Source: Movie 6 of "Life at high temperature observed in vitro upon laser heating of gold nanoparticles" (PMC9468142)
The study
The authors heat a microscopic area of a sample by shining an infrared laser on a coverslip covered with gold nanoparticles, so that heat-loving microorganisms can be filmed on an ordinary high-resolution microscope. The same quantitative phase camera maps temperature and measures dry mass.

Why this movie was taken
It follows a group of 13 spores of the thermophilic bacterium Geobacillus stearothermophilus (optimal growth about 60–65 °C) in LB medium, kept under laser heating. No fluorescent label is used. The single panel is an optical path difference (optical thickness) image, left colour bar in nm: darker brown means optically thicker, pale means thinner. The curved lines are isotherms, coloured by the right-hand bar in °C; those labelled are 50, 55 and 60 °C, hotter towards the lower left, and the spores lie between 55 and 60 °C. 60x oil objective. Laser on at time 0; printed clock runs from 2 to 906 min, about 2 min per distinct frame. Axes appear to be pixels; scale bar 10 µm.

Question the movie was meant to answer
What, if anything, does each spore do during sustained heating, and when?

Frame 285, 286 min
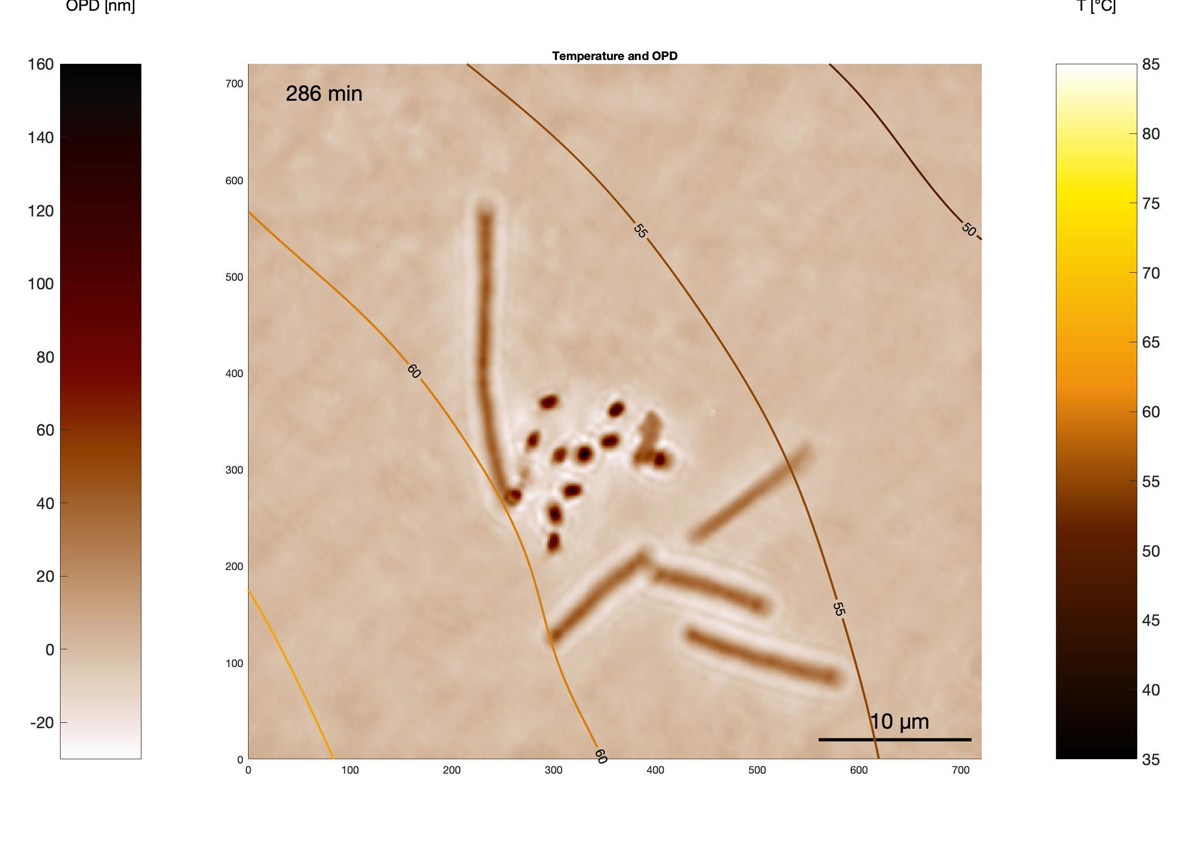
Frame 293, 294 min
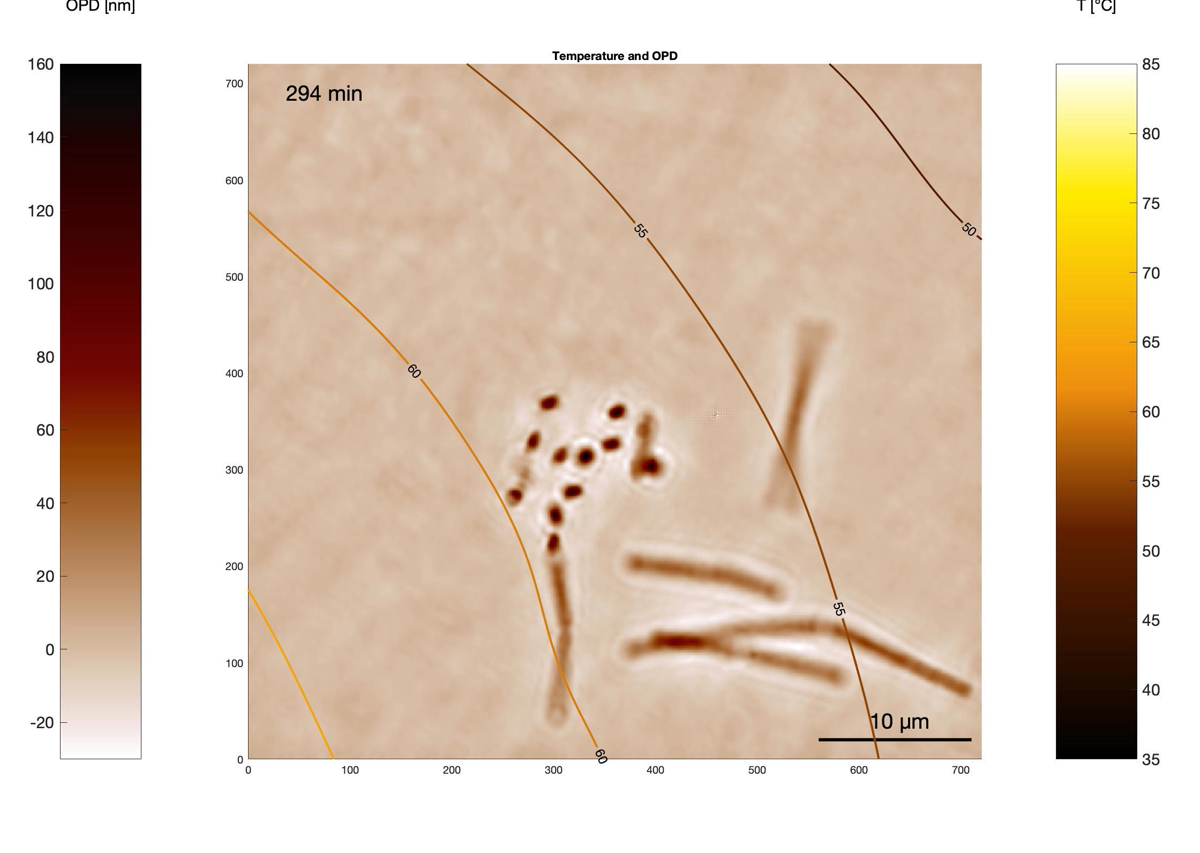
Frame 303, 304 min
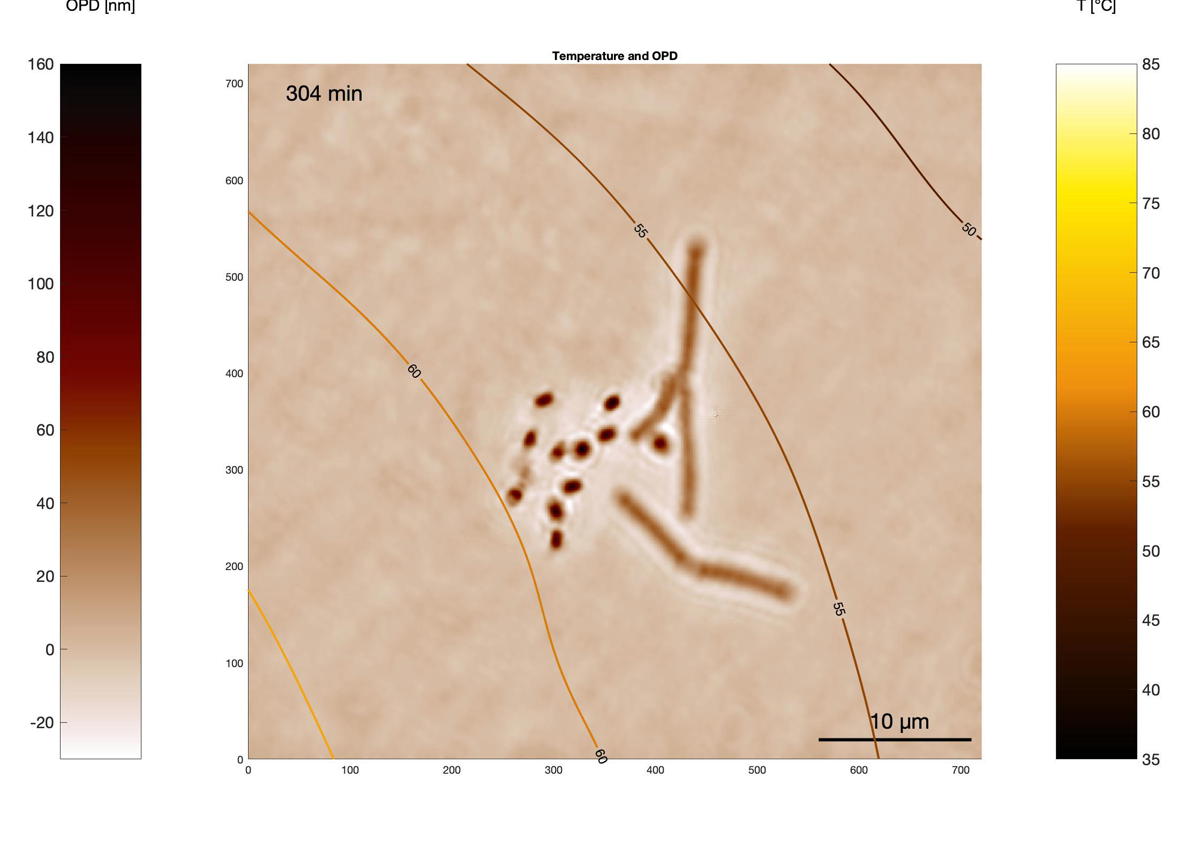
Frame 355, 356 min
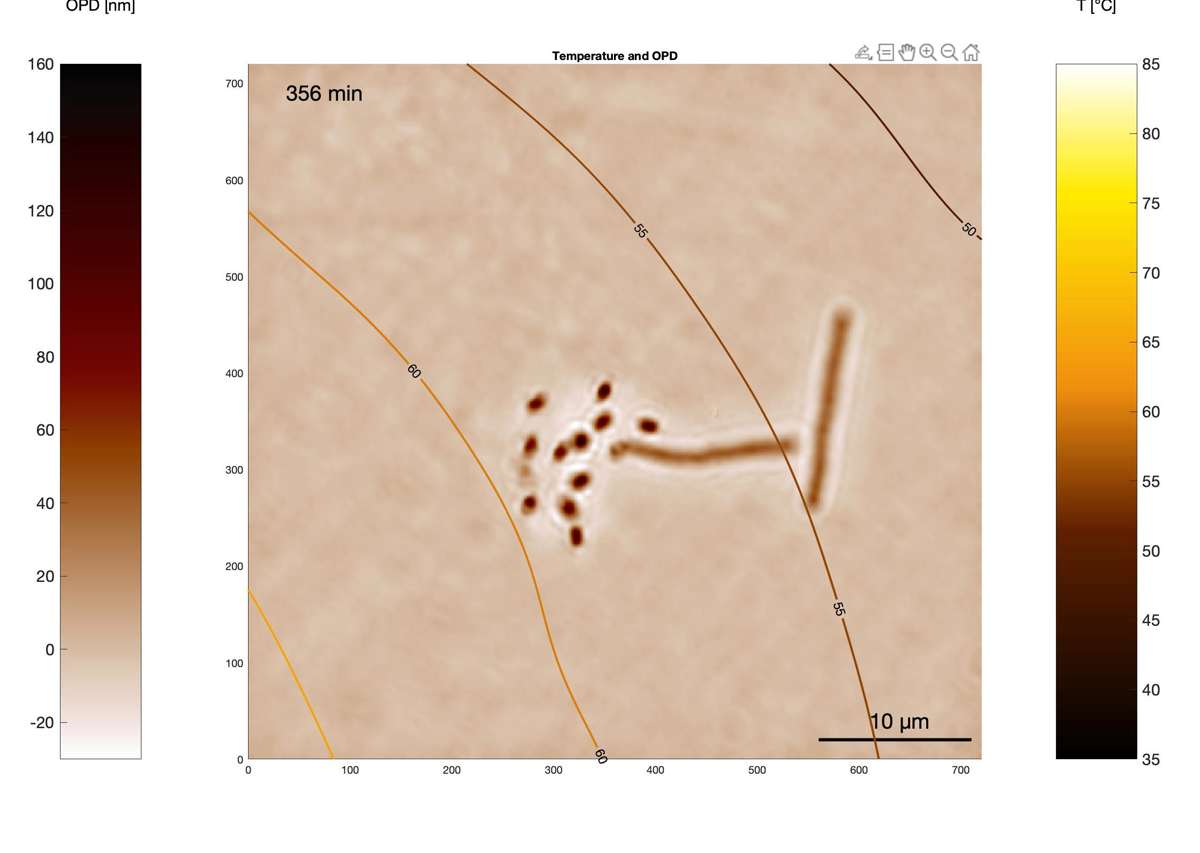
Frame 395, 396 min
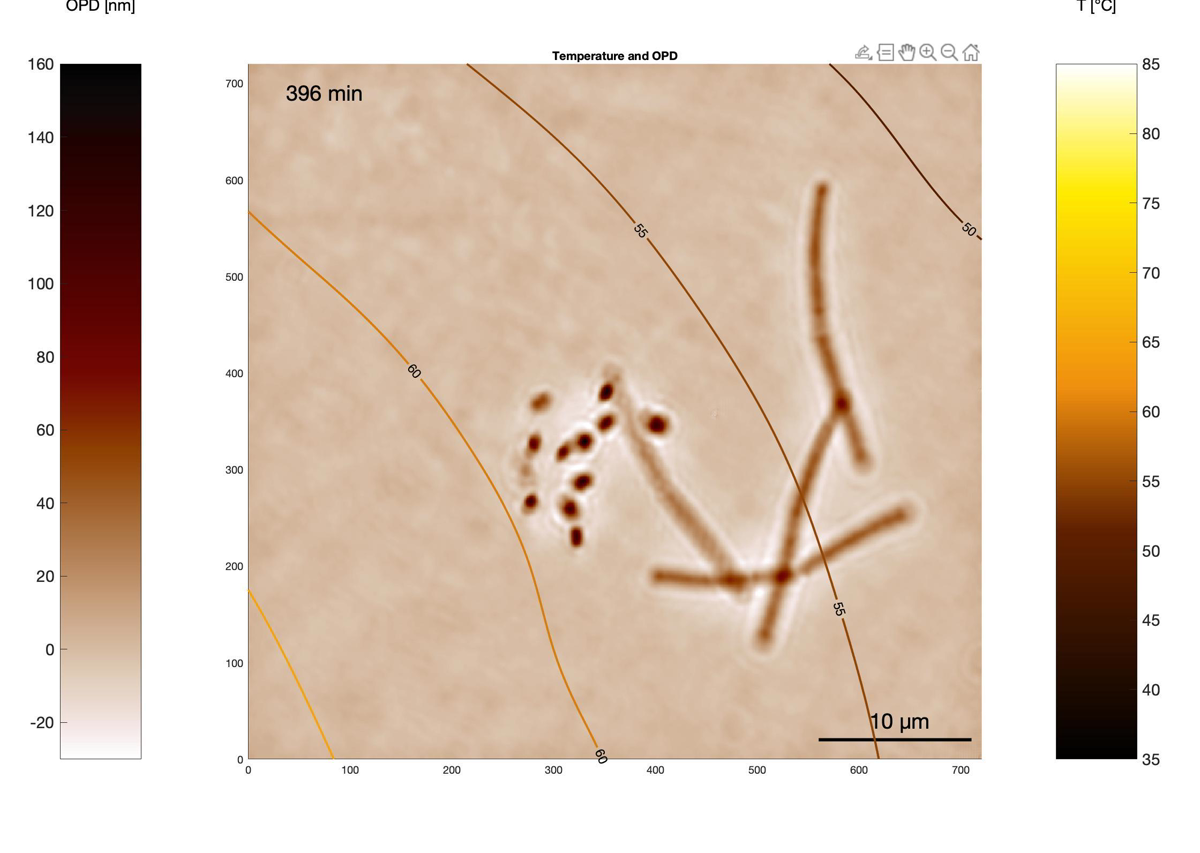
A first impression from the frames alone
Vegetative cells spread almost only toward the cooler side and rarely enter the zone above 60 °C. Seen: in the contact sheets, almost every rod lies beside the spores or on their cooler side, many beyond the 55 °C line. The area hotter than 60 °C stays almost empty; one faint blurred rod near frame 672 seems to cross the line. The bias includes descendants of founders at the hotter edge. The third founder left its site by frame 493 and was on the cooler side of the group by about frame 499. Known: cells and colloids can drift in temperature gradients, and a heated surface can drive convection or thermo-osmotic flow. Inference: thermophoresis, flow along the gold surface, biased swimming or loss of cells that enter the hotter zone could each empty it. It is surprising because the stated optimum is 60-65 °C, so cells are not collecting where they should grow best. Placement of the field could also contribute, since the second lineage began on the cooler side.

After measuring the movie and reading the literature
Rods from heated spores mostly lie cooler
In one movie, rods growing from four heated spores spent only 0.5-6% of their detected area-time in the zone above 60 °C that fills 23% of the image, yet they were there in 29 of 247 sampled frames; why is untested, although the authors already warn that loose cells drift from hot to cold.

What is untested comes first. No file moves the hot spot, uses dead rods or beads, or films Movie 6 rods at second scale, so the cause cannot be decided. The one drift test possible in Movie 6 was null.

What is seen: four of thirteen spores gave rods, and in 4 of 4 time windows the rods were scarce above 60 °C. That zone covers 23% of the image but held 0.5-6% of rod pixel-time. Spreading rods evenly in angle around each founder, at the observed distances, predicts 17-37%. The windows share some rods and founders were placed by eye, so four is an upper bound on independent cases.

The stronger wording fails. Rods were in the hot zone in 29 of 247 sampled frames, in eight detected episodes, and sharp rods lie well inside it at frames 301, 681-685, 691-693 and 709-711.

Evidence against drift: 226 linked steps show no net movement toward cool (-0.06 µm, -0.22 to 0.08), and two of the three hot-zone links went hotter. Rods that jump or leave are invisible to this test. Mean direction points to image right, 27-55° off the cool direction at the spores, and rods seem to pivot on a fixed end. A one-way flow or uneven stickiness is a live rival.

Evidence for an outward push comes from another sample. In Movie 5, 0 of 81 tracks were directed before laser-on; afterwards 42 of 204 were, 34 of them outward and 8 inward, with an outward majority on all sides. The two periods differ in length, tracks were not checked by eye, and swimming is not separated from drift. In Movie 4 coverage just outside 65 °C rose from 6.0 to 16.5%, though the hottest band hardly changed; by eye, Movie 3 colonies grow in the warm zone. So warmth alone does not clear the surface in those two movies.

The authors already warn that thermophoresis, usually hot to cold, carries unattached bacteria away, and attribute the 5-hour mass loss here to departing cells. Fig. 6a shows the asymmetry without comment. Only the occupancy and direction measurements are new.

I give outward displacement with lingering about 50%, one-way field bias 30%, chance and placement 15%, and active cool-seeking swimming about 4-5%. That Movie 6 rods are loose and share Movie 5's movement is inference. E. coli shows that thermotaxis can have a preferred temperature, but nothing here tests it. Searches found no closer report.

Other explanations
1. One-way bulk flow, tilt or uneven stickiness in this field. About 30%. For: bias toward image right, off the gradient axis; fan-shaped blur suggests rods pivoting on a fixed end; rods did not drift along the gradient. Against: Movie 5 movement is radial, but in another sample. Not excluded, because the hot spot was never moved.

2. Chance, with field and founder placement. About 15%. For: at most four cases, windows sharing rods; a fair coin gives all four on one predefined side with probability 1/16; founder 2 starts on the cooler side. Against: founder 1 sits at about 59.3 °C and the radius-matched null predicts 37.5% hot against 3.9% seen.

3. Active swimming down the gradient. About 5%. For: the species swims. Against: nothing direct; runs are unseen at 2 min, and Movie 5 does not separate swimming from drift.

4. Death or lysis in the hot zone. Very unlikely at 60-65 °C: rods there look whole, and Movie 4 coverage rises in the ring just outside the 65 °C line.

5. Segmentation or defocus artefact. Unlikely: the same detector finds hot-zone rods; noise 1.6 nm against a 5 nm threshold. Rods that left the focal plane would be missed.

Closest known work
PMC9468142 (source, opened): the nearest. Same species, device and movie; states that loose cells drift from hot to cold and leave the field. Left as new: only the measured occupancy and off-gradient direction in Movie 6.

PMC5578741 (E. coli thermotaxis, passages opened): cells move to warm, or gather at an intermediate temperature under attractants. Different species; receptor-driven swimming, which Movie 6 does not test.

PMC8813924 (thermo-osmotic flow at a gold-liquid interface): abstract seen in search only, reading failed because calls ran out. A lead for the flow rival.

PMC9069135 (B. subtilis motility at high temperature): abstract only, not opened. Most cells become stuck to the surface as temperature rises.

Seven searches on bacterial thermophoresis, thermotaxis, confinement and thermo-osmosis gave nothing closer among openings seen.

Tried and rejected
- Steady drift of persisting rods along the gradient: no net step in 226 links.
- "Nearly empty hot zone": rejected, 29 of 247 frames in 8 detected episodes.
- Founder placement alone: does not reproduce the deficit under an angle-uniform null.
- Raw occupancy before 185 and after 777: discarded, residual spore signal.
- Movie 1 inner-disc fall (0.042 to about 0.01-0.03 coverage): would favour hot-zone loss, but not used because cells there change contrast.
- Movie 4 innermost band: not used, overlay lines and text contaminate it; the 60-90 pixel band hardly changed (4.0 to 4.7%), so the hottest centre did not fill.
- Movie 2: cells too faint at this size to track by eye.
- Not run: eye check of Movie 5 tracks, true lineage tracing in Movie 6, full reading of PMC8813924. No calls remained.

